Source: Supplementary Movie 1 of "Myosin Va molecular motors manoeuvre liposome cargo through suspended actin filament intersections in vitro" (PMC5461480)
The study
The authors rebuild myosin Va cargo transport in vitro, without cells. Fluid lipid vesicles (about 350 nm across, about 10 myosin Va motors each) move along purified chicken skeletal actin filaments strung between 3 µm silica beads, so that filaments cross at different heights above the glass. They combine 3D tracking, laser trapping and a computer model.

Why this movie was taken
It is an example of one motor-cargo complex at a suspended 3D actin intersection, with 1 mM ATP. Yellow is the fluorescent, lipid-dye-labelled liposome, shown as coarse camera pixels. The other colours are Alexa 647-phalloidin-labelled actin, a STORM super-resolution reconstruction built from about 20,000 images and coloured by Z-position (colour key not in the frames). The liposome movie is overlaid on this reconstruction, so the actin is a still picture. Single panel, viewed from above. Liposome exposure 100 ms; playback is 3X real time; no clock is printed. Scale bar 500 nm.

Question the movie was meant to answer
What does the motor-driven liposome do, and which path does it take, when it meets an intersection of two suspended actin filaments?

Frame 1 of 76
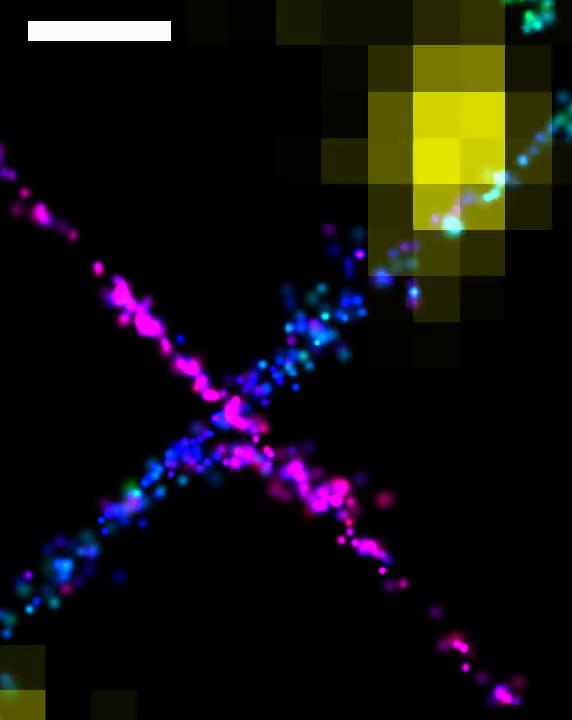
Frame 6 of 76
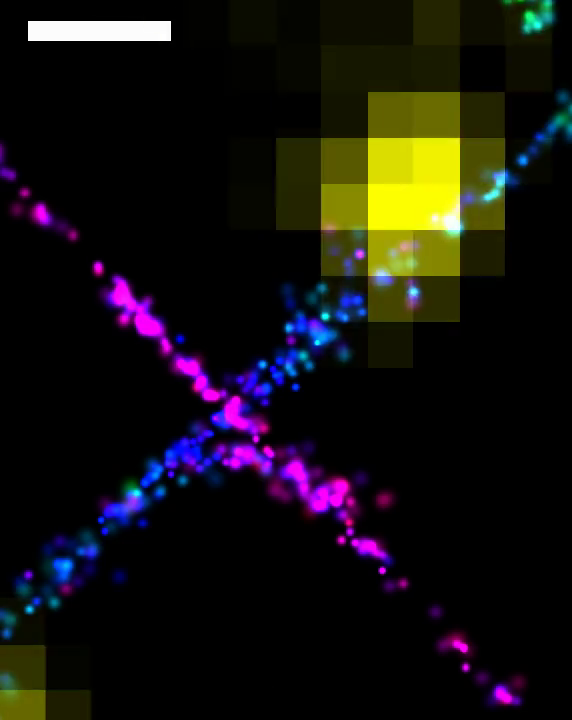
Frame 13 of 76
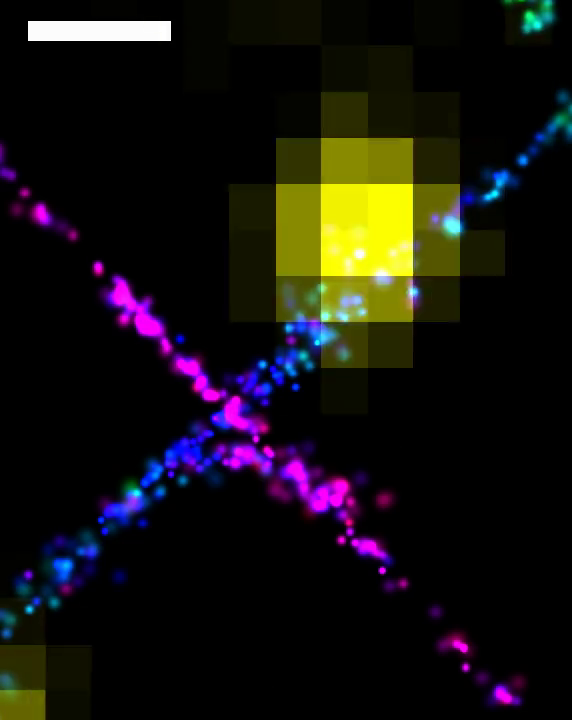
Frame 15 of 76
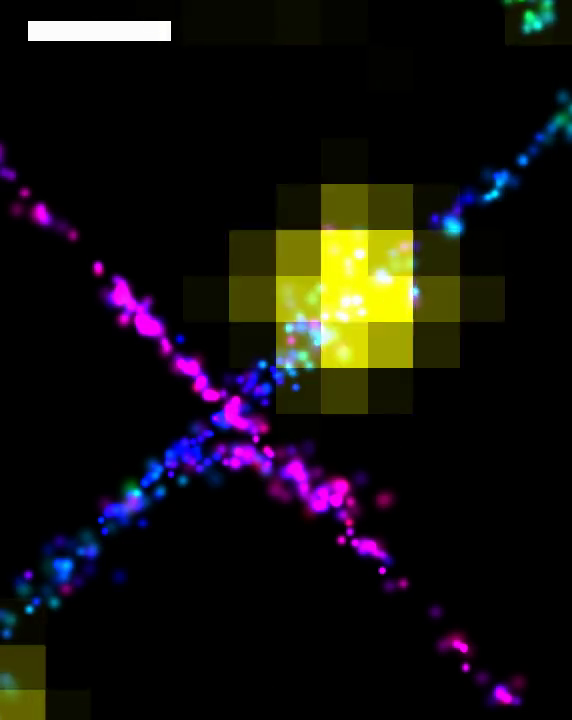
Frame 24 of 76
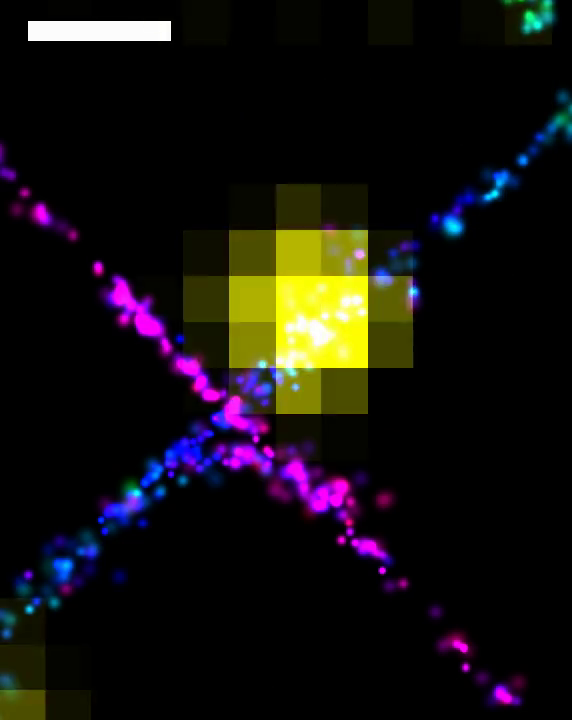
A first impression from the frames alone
The travelled filament appears to bend in height toward the second filament exactly at the crossing. Seen: the travelled filament's Z-coding is not monotonic. It runs from one end of its range at the far approach arm, through an intermediate value, to a value close to the second filament's at the junction, then back again along the exit arm. Inference: a taut filament strung between two beads should be nearly straight, with at most one steady slope, so an extremum at the junction suggests that the filaments touch, stick or press on each other there. The junction would then be a mechanical node with little or no gap. Motors on the vesicle could reach both tracks, and the vesicle's height change could partly be the track's own dip or rise. The notes mention convergence, but not the return on the far side or the possibility of contact. The sign of the bend is unknown without the Z key.

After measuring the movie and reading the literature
Actin tracks cross with a gap, probably unbent
At the one crossing examined, the track's height colour shifts toward the second filament only within about 150-200 nm of the crossing, probably because signals from the two filaments overlap; farther out neither filament bends toward the other, and the authors' own arm measurements of this crossing give a 186 nm gap.

Two limits first. This is one crossing in one still reconstruction, and the decisive test, refitting the raw localizations at the crossing, could not be run.

The first reader saw the travelled filament's height colour move toward the second filament's at the crossing and back, and suggested contact. With the published key the strip averages about +150 nm in the central 200 nm, then +11 and +58 nm in the next 100 nm on either side, and is mostly a little below zero beyond. About 70% of the central light has the second filament's colour.

There is no sign of a bend along the arms. A tent beats a straight line with all spots (p=0.011), but not when the central 150 nm either side is left out (p=0.65). The arms then point to about -35 to -50 nm at the crossing, with the second filament level near +180 nm. The test could have found a wide bend: a simulated one reaching the second filament gave about -250 nm/um, against -14 here. Contact should bend both filaments; neither of the 2 does so over the arms.

The paper agrees. Supplementary Fig. 14 is this crossing, with mean heights of -38+/-4 and 148+/-5 nm and a separation of 186+/-6.4 nm. Its regions omit the centre, so it does not settle what happens there.

The local shift remains, and here a further test went partly against me. I rebuilt the crossing from the movie's own arm pieces, without any bend. Colour overlap alone reached the observed height within 150 nm in 12-13% of runs, and at 75-200 nm in 5-12%. A local 100-nm lift fitted those bins better, but was too high at 150-300 nm in 88-100% of runs. Synthetic filaments gave the same picture. So colour overlap is a plausible but incomplete cause. Height bias from overlapping emitters in the raw astigmatic frames could supply the rest, but is untested. A real short rise is possible, about 20%. It is mechanically awkward, since one contact should deflect a suspended filament out to its supports (inference). It would also leave nearly all spots at 75-200 nm more than 100 nm short of the second filament.

Movie 2, the only other one with height, has one arched filament, but the arch's best position is 350 nm from the crossing, with a range that just includes it, and its partner is not significantly bent. That is 0 of 1 repeats centred on the crossing.

Verdict: the bend over the whole span is refuted for this crossing; contact is not supported; the local colour shift is probably overlap, with its exact source open.

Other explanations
1. Real short rise of about 50-100 nm within 200-300 nm (about 20%). FOR: fits the shoulder better than straight filaments in both simulations. AGAINST: the second filament shows no return bend; a single contact should deflect a suspended filament out to its supports, not make a hump that levels off (inference); a 100-nm lift overshoots 150-300 nm in the rebuilt crossings. Even if real, it would not bring the spots at 75-200 nm to the second filament's height.
2. Colour mixing alone, without raw-frame bias (part of the 70%). FOR: 12-20% of straight runs reach the 0-150 nm rise. AGAINST: the shoulder, 5-12%.
3. Astigmatic height bias from overlapping emitters (part of the 70%). FOR: ambiguity within about two PSF widths is known (PMC10724183). AGAINST: raw frames not available; the authors dropped elongated spots.
4. Wide bend with contact (<3%). FOR: p=0.011 with all spots. AGAINST: masking, power test, 186 nm.
5. Broad slack or fluctuation unrelated to the crossing (about 7%). FOR: lateral scatter up to 81 nm. AGAINST: no consistent curve; free knot at +850 nm.

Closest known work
PMC5461480 (opened; the source): same crossing and data; reports constant height and a 186 nm separation. It does not profile height along a filament or measure the centre; that is all that is left. PMC10724183 (opened, passages): overlapping emitters make astigmatic heights ambiguous or biased; simulation, not actin crossings. PMC4585720 (listing only): astigmatic fitting method. Searches listed no paper on suspended actin filaments bending toward each other at a crossing.

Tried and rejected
Needed and not possible: refitting the raw localizations, and pulling one filament. Strip-averaged height: rejected, about 70% of the central light is second-filament coloured. Tent with all spots: significant, lost on masking. Synthetic straight and bent crossings: wide bends detectable, local rise not separable. Rebuilt crossings from real arm pieces, run for this check: first attempt gave no output, second worked and weakened colour overlap as the sole cause. Corrected from my first report: overlap lowered from 80% to 70%, local rise raised from 10% to 20%; the statement on a check that wide 100-nm tents never matched the arms holds for the 300-1400 nm contrast, while 17% fell below the data in the 150-300 nm bin. The liposome's own height was not measured.

